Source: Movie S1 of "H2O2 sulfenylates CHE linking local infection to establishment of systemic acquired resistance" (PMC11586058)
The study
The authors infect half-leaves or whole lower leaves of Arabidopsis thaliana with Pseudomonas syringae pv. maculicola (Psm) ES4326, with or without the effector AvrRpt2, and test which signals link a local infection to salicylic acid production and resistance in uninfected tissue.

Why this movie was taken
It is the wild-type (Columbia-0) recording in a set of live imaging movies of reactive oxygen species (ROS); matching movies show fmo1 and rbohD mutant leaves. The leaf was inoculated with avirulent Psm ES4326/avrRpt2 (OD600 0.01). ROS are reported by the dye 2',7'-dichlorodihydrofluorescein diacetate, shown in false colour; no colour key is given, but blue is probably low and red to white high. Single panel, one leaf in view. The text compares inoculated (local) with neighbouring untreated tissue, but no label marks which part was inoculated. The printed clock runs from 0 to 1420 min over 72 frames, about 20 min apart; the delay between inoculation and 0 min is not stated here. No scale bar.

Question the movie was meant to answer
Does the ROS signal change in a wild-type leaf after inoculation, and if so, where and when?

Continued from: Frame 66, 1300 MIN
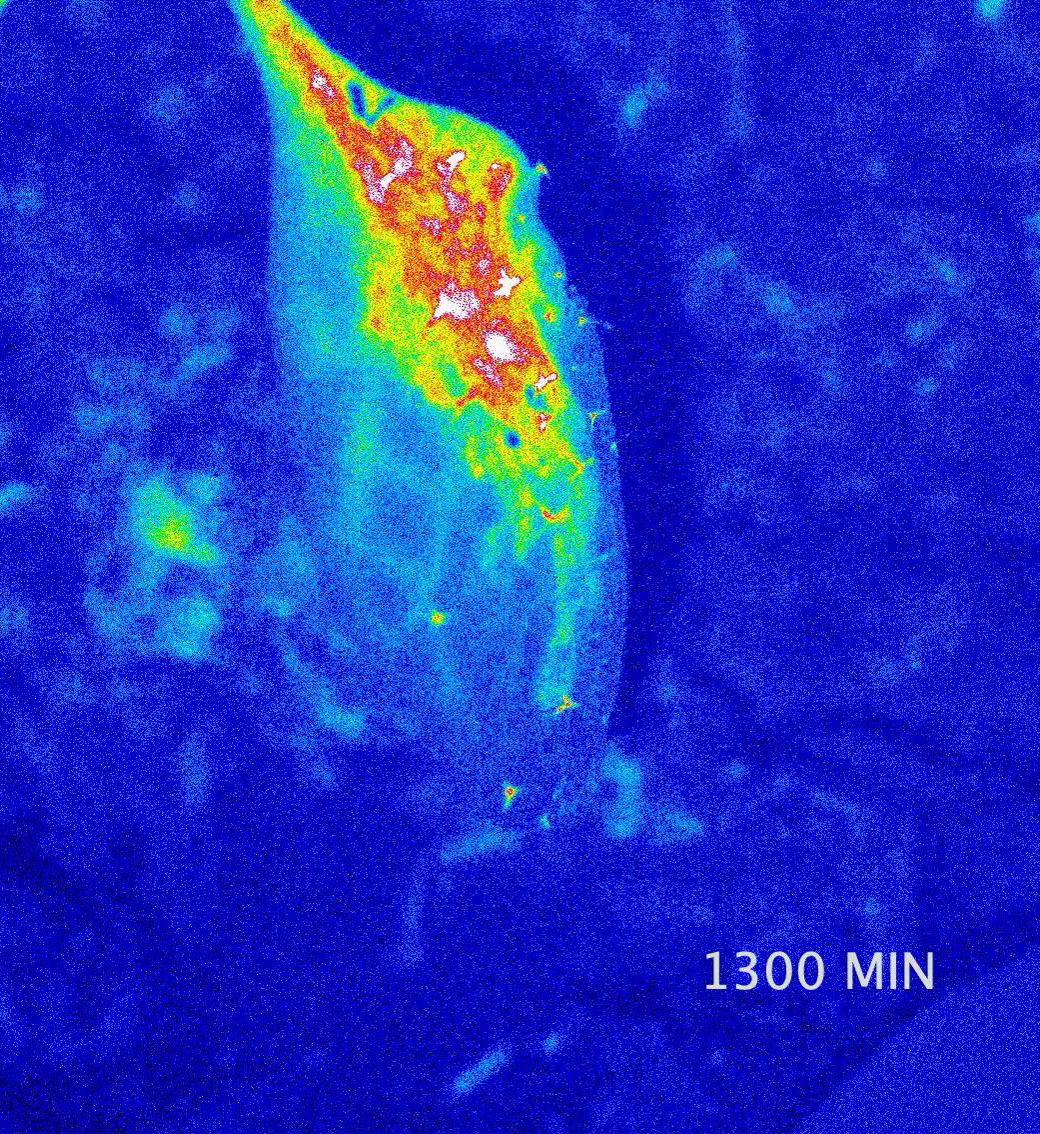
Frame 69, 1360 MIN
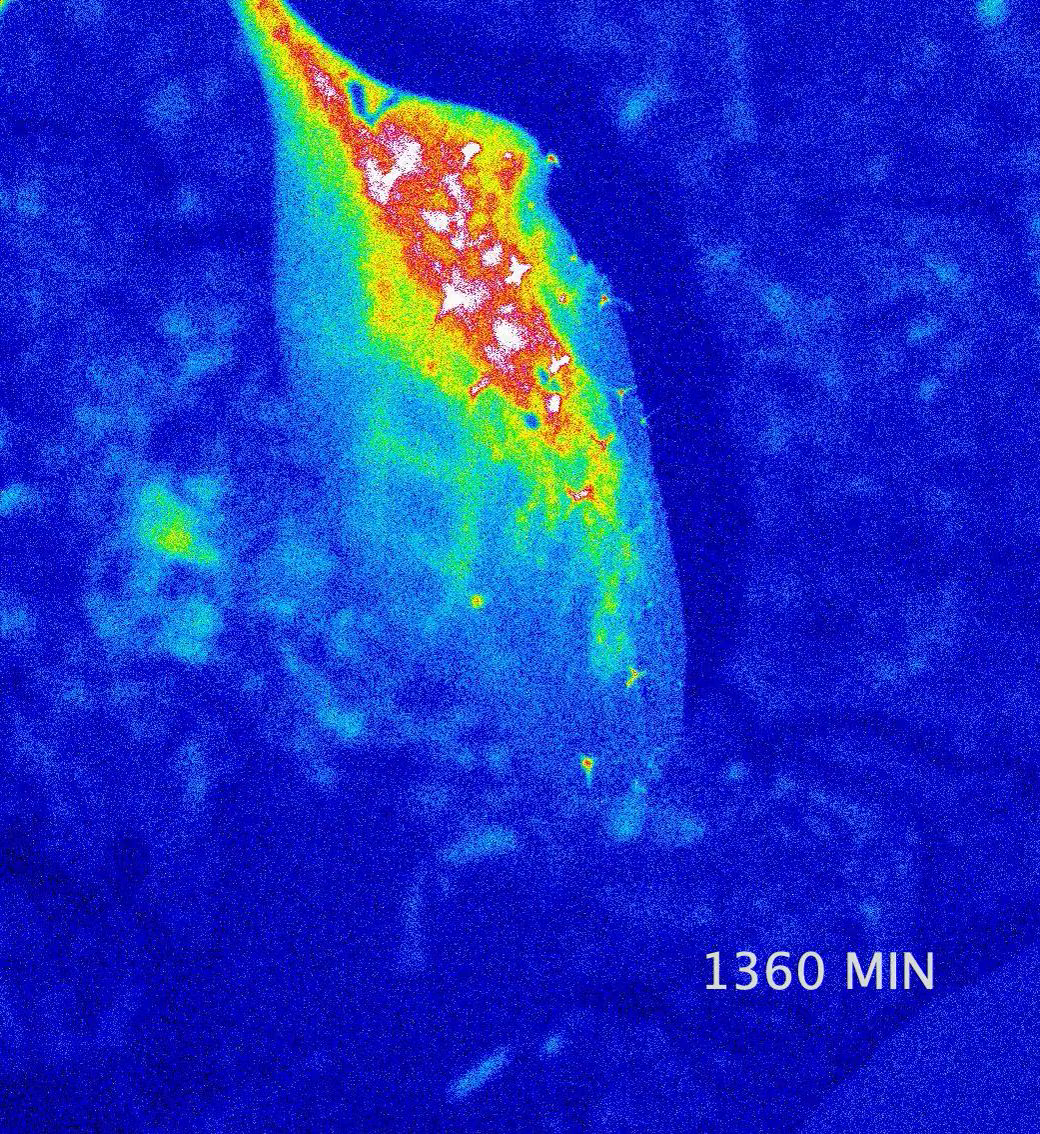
Oxidation keeps extending through the distal blade, now as a clear network, while the responding half reopens. Strands link the midrib region with the opposite half and run toward the isolated distal trichome. They sharpen by 1340 min and are brightest at 1360, together with the band beside the outer margin. Their branching geometry strongly suggests veins. Cells along the veins are probably producing ROS, perhaps relayed through RBOHD, although oxidised dye in the vasculature could look similar. The mesophyll between them rises less.

Clusters at the base and around the large trichomes in the responding half enlarge and saturate, hiding any further gain.

The outer margin pulls in until about 1320 min, then moves outward, mostly after 1340, as the whole blade swings and its tip travels farthest. This reversal weakens the collapse reading of the recent narrowing: reversible curling or leaf movement fits better. Because the tissue is spreading while signal still rises, crowding cannot explain this gain, though a changed viewing angle may help reveal the veins.

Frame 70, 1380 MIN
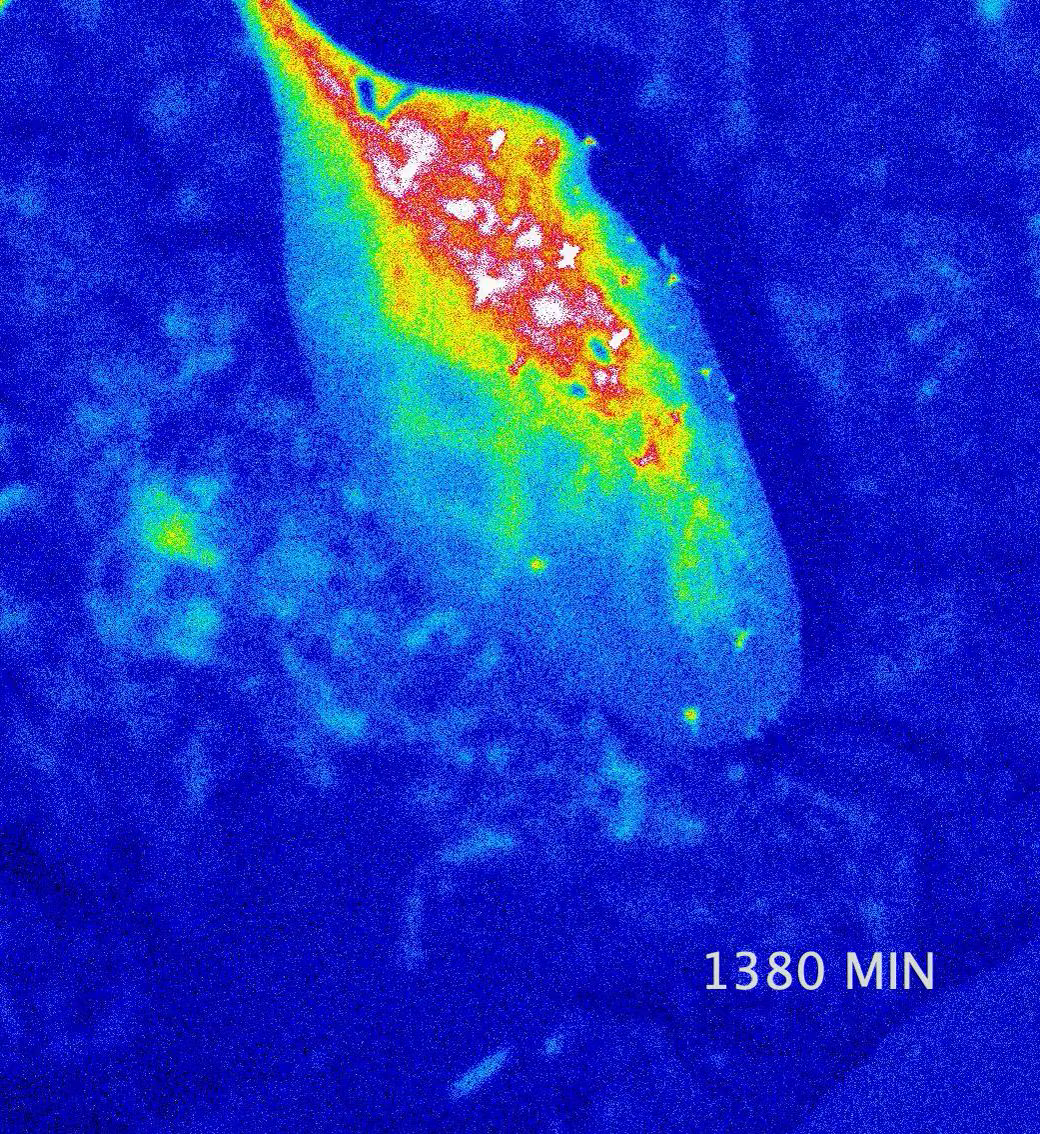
The outer half of the blade uncurls rapidly, and oxidation stays high through the move. The whole leaf swings sideways with its tip leading. The two large trichomes separate and the distal trichomes move apart across the blade, while base-to-tip length barely changes. So the narrowing after 1260 min was mainly reversible curling, not hypersensitive collapse; turgid, living tissue probably drives much of this movement.

Signal holds across the responding half and fills in slightly between its saturated clusters. Spreading tissue should dilute it, so oxidation is probably continuing, though a flatter view may also expose more of the zone. The patch across the midrib and the distal strands persist at the new angle, supporting real vein-associated signal, but they do not clearly advance.

The two small low-signal islands near the distal end of the hottest zone now stand out sharply and move with the tissue. They have been there since 0 min at about the same size, and look darker only because the tissue around them has brightened. They are therefore not cells killed late in this response; inoculation wounds or tissue that never loaded dye fit better.

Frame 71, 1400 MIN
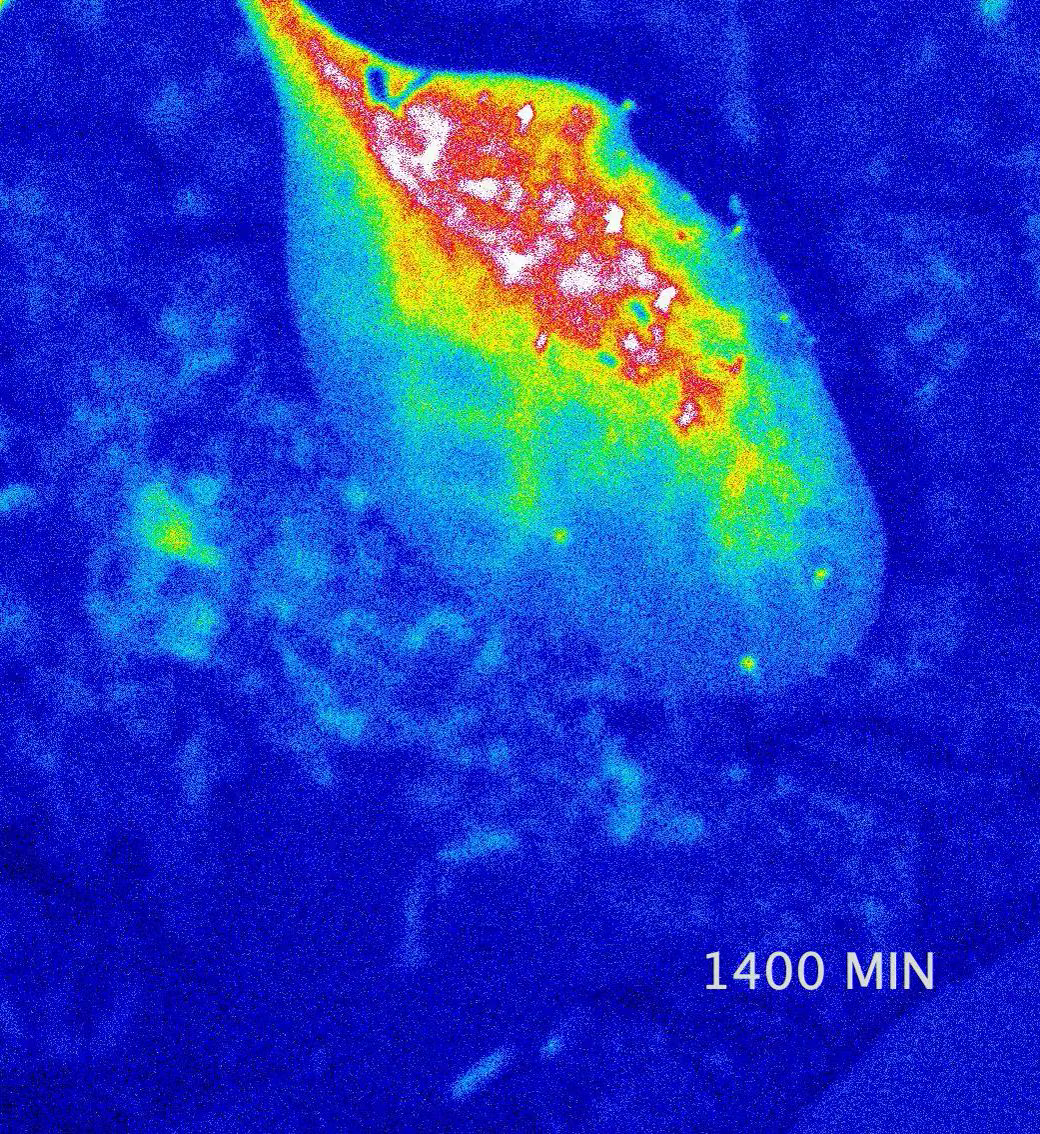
Oxidation is still building and strengthening toward the tip, even as the outer half keeps uncurling. Mesophyll cells in the responding half join into larger saturated clusters, and the strand beyond the oblique line intensifies, with weaker signal filling in around it toward the distal trichomes. Because this tissue is spreading, crowding cannot explain the gain. Continued ROS production beside a vein, probably sustained by RBOHD, fits best, although flattening may expose more of the strand and transported dye remains possible. Across the midrib, the patch holds with little clear advance. The leaf tip stays the lowest part of the blade and brightens only slightly as it swings.

The blade swings again, tip leading. Trichomes separate across the outer half but hardly along its length, as unrolling rather than growth would produce. Much of the responding half therefore still behaves as turgid tissue. The two old low-signal islands draw apart with the unrolling tissue and do not clearly enlarge, so they give no sign of a spreading lesion.

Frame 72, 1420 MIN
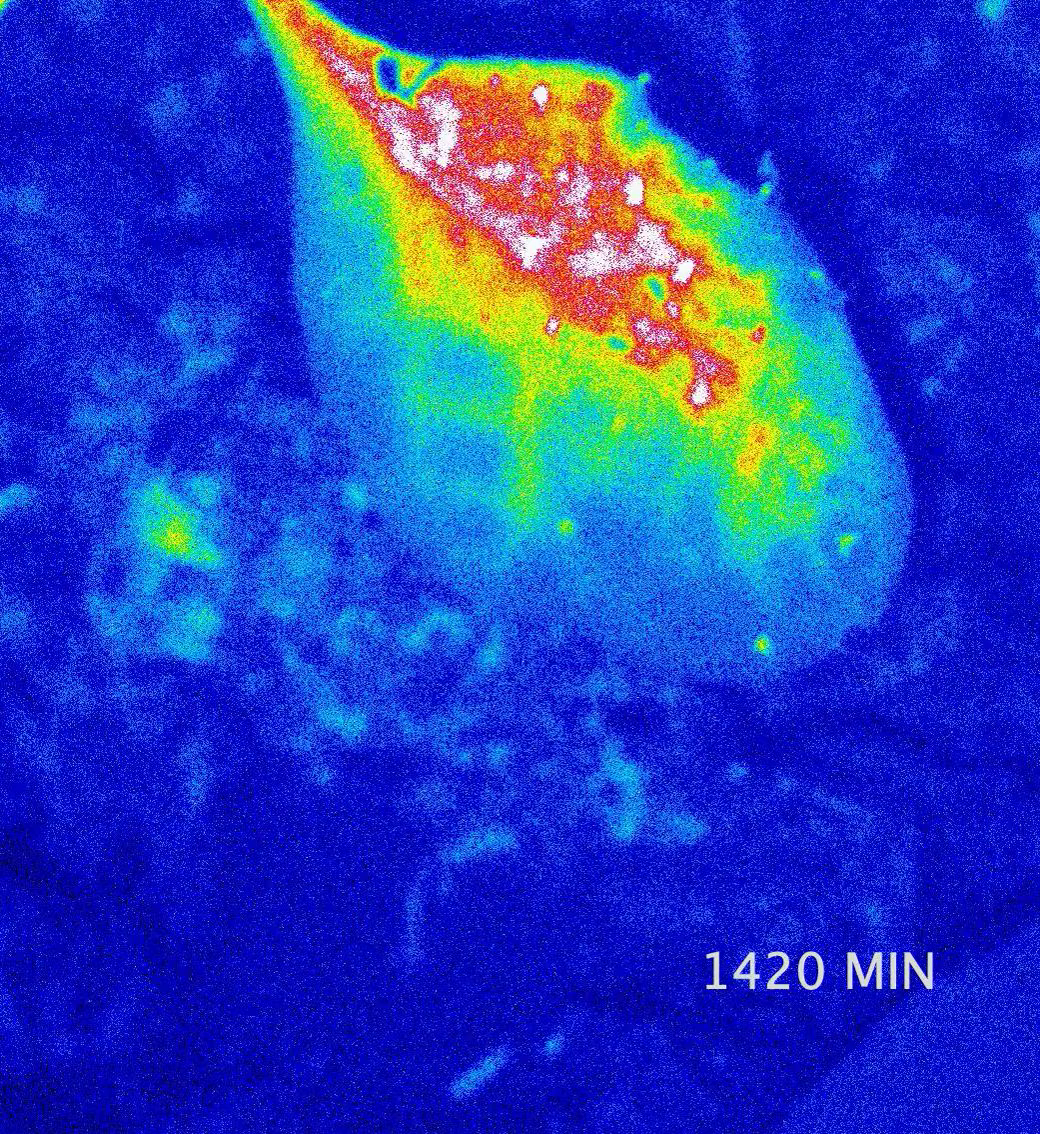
The responding half ends the recording still strongly oxidised and still unrolling. Its clusters around the large trichomes stay saturated, and the gap between the main zone and the first distal cluster fills in, so cells there are now linked by high signal. Trichomes keep separating across the blade, which should dilute the signal, so continued ROS production probably supplies this local gain, though flattening may expose more tissue. Farther out, the strand broadens only slightly, and the patch across the midrib and the vein-like network mainly hold. The low-signal islands move apart without clearly enlarging, so no spreading lesion is visible.

Over the movie, this wild-type leaf builds slow, confined oxidation for hours, then shows late signal across the midrib and along probable veins, while the tip stays low. That fits cell-to-cell ROS relay into neighbouring tissue, but dye or bacterial transport remains possible; the rbohD and fmo1 movies are needed to test which pathway drives it.

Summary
In this wild-type leaf, a confined patch of tissue, probably the inoculated half, builds up oxidation over hours and later involves its neighbours. From other work, RPS2 detects AvrRpt2 activity and RBOHD supplies much of the apoplastic ROS, with effector-triggered ROS typically peaking 4 to 8 h after infection (PMC10152679). The dye reports general oxidation and can retain past signal.

A weak patch is already present at 0 min. The whole leaf brightens slightly in the first hour, then the opposite half stays flat until about 900 min. The zone in one basal half-blade holds nearly level to about 220 min, then rises slowly with pauses, bounded by the midrib and an oblique distal line. It turns patchy by 720 min and intensifies from about 800 min as clusters merge. Signal crosses the midrib and passes the oblique line by 1000 to 1080 min. Across the midrib it rises sharply after 1120, and vein-like strands extend toward the tip from about 1220 onward. The petiole brightens from about 880 to 1160. By 1420 min many clusters are saturated, and the tip remains low. The blade swings and curls reversibly, and no spreading lesion is visible.

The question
Yes, the ROS signal changes strongly. It rises first in one basal half-blade (300 and 720 min), then across the midrib (clear by 1080, strong at 1220) and along distal strands (1300 to 1420). The movie answers when and where within this leaf clearly, but local versus neighbouring tissue only partly, because the inoculated area is unmarked. Delayed spread fits a relay between cells; dye or bacterial transport could also contribute. Times count from the start of recording, not from inoculation. In the matching movies, one fmo1 leaf also builds a signal that spreads across much of its basal blade, whereas in one rbohD leaf the signal stays mainly in one patch and stops expanding after about 1040 min. That suggests the spread needs RBOHD more than FMO1, but with single leaves, unknown display scales and no mock control it is only a hint. Nor does this movie show that infection caused the rise, or signal in other leaves.

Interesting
1. Late signal follows a branching, probably vascular network. The strip that brightens first across the midrib joins the midrib band at its basal end, like a lateral vein. Vein-associated cells may relay ROS, or veins may carry oxidised dye or bacteria. The pattern is fairly certain, its cause is not. Use a genetically encoded peroxide sensor, a vascular tracer and fluorescent bacteria.

2. Two small low-signal islands near the oblique edge are present from 0 min, at the same place in the tissue and with little change in size, so they are not late cell death. Inoculation wounds or poorly loaded tissue are likely. If they are inoculation sites, they would mark the responding half as the treated one, which is a guess. Compare mock-inoculated leaves, and stain for dead cells.

3. The responding half curls and reopens twice, tightest near 80 min and near 1320 to 1340, about 21 h apart. That spacing would suit a daily leaf movement, though two events cannot establish a rhythm; local turgor changes during immunity are also possible. The reversal is clear, a link to immunity only a guess. Track leaf shape in three dimensions, with water potential, in mock, rps2 and rbohD leaves.

